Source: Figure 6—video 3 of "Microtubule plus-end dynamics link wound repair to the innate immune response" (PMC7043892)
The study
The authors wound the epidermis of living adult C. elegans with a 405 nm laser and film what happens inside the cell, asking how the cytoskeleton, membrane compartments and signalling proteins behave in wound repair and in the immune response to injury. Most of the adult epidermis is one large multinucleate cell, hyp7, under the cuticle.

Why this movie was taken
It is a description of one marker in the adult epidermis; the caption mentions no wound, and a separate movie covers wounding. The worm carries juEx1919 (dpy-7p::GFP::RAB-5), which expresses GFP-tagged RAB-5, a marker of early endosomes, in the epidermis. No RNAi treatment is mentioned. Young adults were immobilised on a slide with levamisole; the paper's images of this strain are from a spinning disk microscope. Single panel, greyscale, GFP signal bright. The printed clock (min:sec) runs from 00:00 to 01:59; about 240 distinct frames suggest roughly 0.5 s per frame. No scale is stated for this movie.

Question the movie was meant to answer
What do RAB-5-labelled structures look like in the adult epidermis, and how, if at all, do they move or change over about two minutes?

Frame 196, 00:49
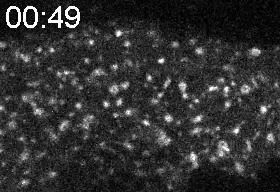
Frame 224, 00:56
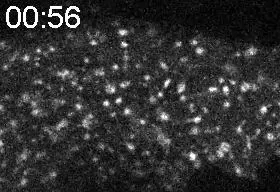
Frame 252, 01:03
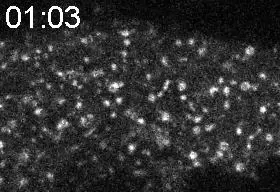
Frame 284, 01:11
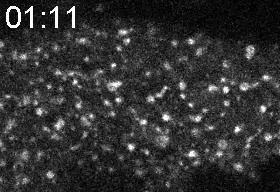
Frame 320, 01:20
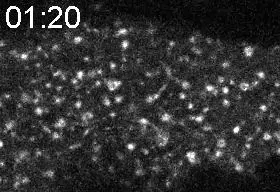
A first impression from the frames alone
A bright endosome fades while the bead row beside it gathers into a new compact body. Seen: a bright endosome and a row of two or three small GFP::RAB-5 puncta sit side by side for most of the first 45 s. Around 00:49 the endosome turns patchy and draws out toward the beads. At 00:56-00:58 the bead row becomes one elongated streak, and by 01:01 it is a compact body about as bright as the fading endosome, which is barely visible by 01:15. Inference: RAB-5 membrane may pass from one compartment to a neighbour, or small carriers may coalesce into a new endosome at the parent's expense. The notes record the fading but do not link it to the gain next door. A faint body reappears near the old site around 01:32, so a tilt in depth is a real alternative.

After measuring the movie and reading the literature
Bead row gathers; fading neighbour not the source
In unwounded worm skin one short row of early-endosome beads pulls together into a compact body in about four seconds without gaining total signal, while the bright endosome beside it fades only about ten seconds later and then partly returns, so this movie gives no evidence that one fed the other.

The key test of depth, a z-stack, does not exist for this movie, and there is no membrane or cargo label. Fusion, tubule identity and true loss of RAB-5 therefore remain untested. What can be tested is whether a fading endosome paid for the bead row's gain. It did not, on any measure large enough to matter.

The adult worm epidermis is filled with RAB-5 endosomes. The first reader saw a bright one fade while small beads beside it became a compact body. Both changes are real. After duplicates were removed and drift corrected, the bead row stays still for about 57 s; its right end then runs inward, and by 60-61 s it is one compact body. Its length falls by half and its peak rises, yet its total signal rises in 0 of 36 aperture and background choices. It looks brighter because light is gathered into less space. Faint light between the beads leans towards a beaded tubule, but blur could produce it.

The neighbour loses little meanwhile (ratio 0.83-0.94). Its main fade comes at 69-78 s, after the body has formed. The smallest loss estimated there is 3,205 units; the largest rise in the body is 706, and its median change is -157. In 11 of 36 variants there is a small rise, so a minor transfer is not excluded.

Three measurements count against a neat story. The row's total drifts even when it is still, from 3,843 to 6,303 units, so I do not claim conservation. A positive correlation between the two objects vanished with a local background and is withdrawn. The fading endosome's remnant is not clearly more spread out, so defocus is inferred rather than shown. In its favour, a compact object returns at 93 s where the endosome was last compact, 3 of 3 measured neighbours do not fade, and the paper's own z-series of other markers changes within 0.3 µm.

Gathering is not unique: 3 of 6 viewed candidates elsewhere do the same, without a gain in total. No other movie can test it; the wound RAB-5 movie has a frame every 15 s.

The source says large RAB-5 structures exchange with smaller vesicles, citing this movie; the figures viewed show no such event. RAB-5 compartments fusing in living C. elegans are published for intestine (PMC9359993). What is left is a modest example in epidermis.

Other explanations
1. RAB-5 membrane passes from A to B (first reader). For: only about 12 px apart; 11 of 36 variants show a small rise in B during A's fade. Against: gain during gathering in 0 of 36; A's loss comes about 10 s late; the largest rise in B (706) is far below the smallest loss in A (3,205). About 5%; a minor transfer below that size is untested.
2. A truly loses RAB-5 and another endosome arrives at 93 s. For: real loss of light, single plane. Against: persistent displaced remnant and return at A's last compact position. About 22%.
3. A breaks up at 70-73 s and partly reassembles. For: patchy shape at 71-73.5 s. Against: light falls 2- to 3-fold even in a following aperture. About 10%.
4. Whole-field focus shift as sole cause. Against: 3 of 3 neighbours and mean brightness steady. Under 5%. Slow local focus change may explain drift in B's total.
5. The beads crowd without fusing. Not distinguishable at this resolution; B stays one body for 30 s and moves as one at 90-93 s, which favours continuity but does not prove it.
6. Duplicates, compression, saturation or drift. Duplicates removed, drift corrected; smoothed background-subtracted A and B peaks are 167 or below. Under 2%.

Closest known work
Nearest: PMC9359993 (FERARI; opened by passages). In C. elegans intestine GFP-RAB-5 compartments fuse with each other, dock on SNX-1 structures and fuse with larger endosomes (n = 19 fusing). Same: RAB-5 bodies merging over seconds in living worms. Left as new: only that a motionless bead row gathers in about 4 s in epidermis, without a second colour.
PMC5053806 (Chuang et al. 2016; opened by passages): same transgene and tissue, motile GFP::RAB-5 puncta at about 0.96 µm/s; the passages read do not describe merging.
PMC8041880 (opened by passages): models endosome fusion and fission as general behaviour.
PMC7239482 and PMC8219167 (abstracts only): endosomal tubules and fission in C. elegans.
PMC7043892 (source): exchange with small vesicles stated.

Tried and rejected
Transfer by summed intensity, 36 aperture/background choices: not supported. Short-term correlation: +0.55 with a wide background but -0.16 (95% -0.52 to 0.23) with a local one, so uninformative and withdrawn. Strict conservation of B: not established. Following-aperture photometry of A: loss not explained by sideways spread, and blur not demonstrated. Field focus or bleaching: rejected. Automatic collapse search recovers the known event (56 s; 212,129) but shows no directional bias, and 3 of 6 viewed candidates failed. Wound movie: forward 34 v reversed 29, and sampling too slow.

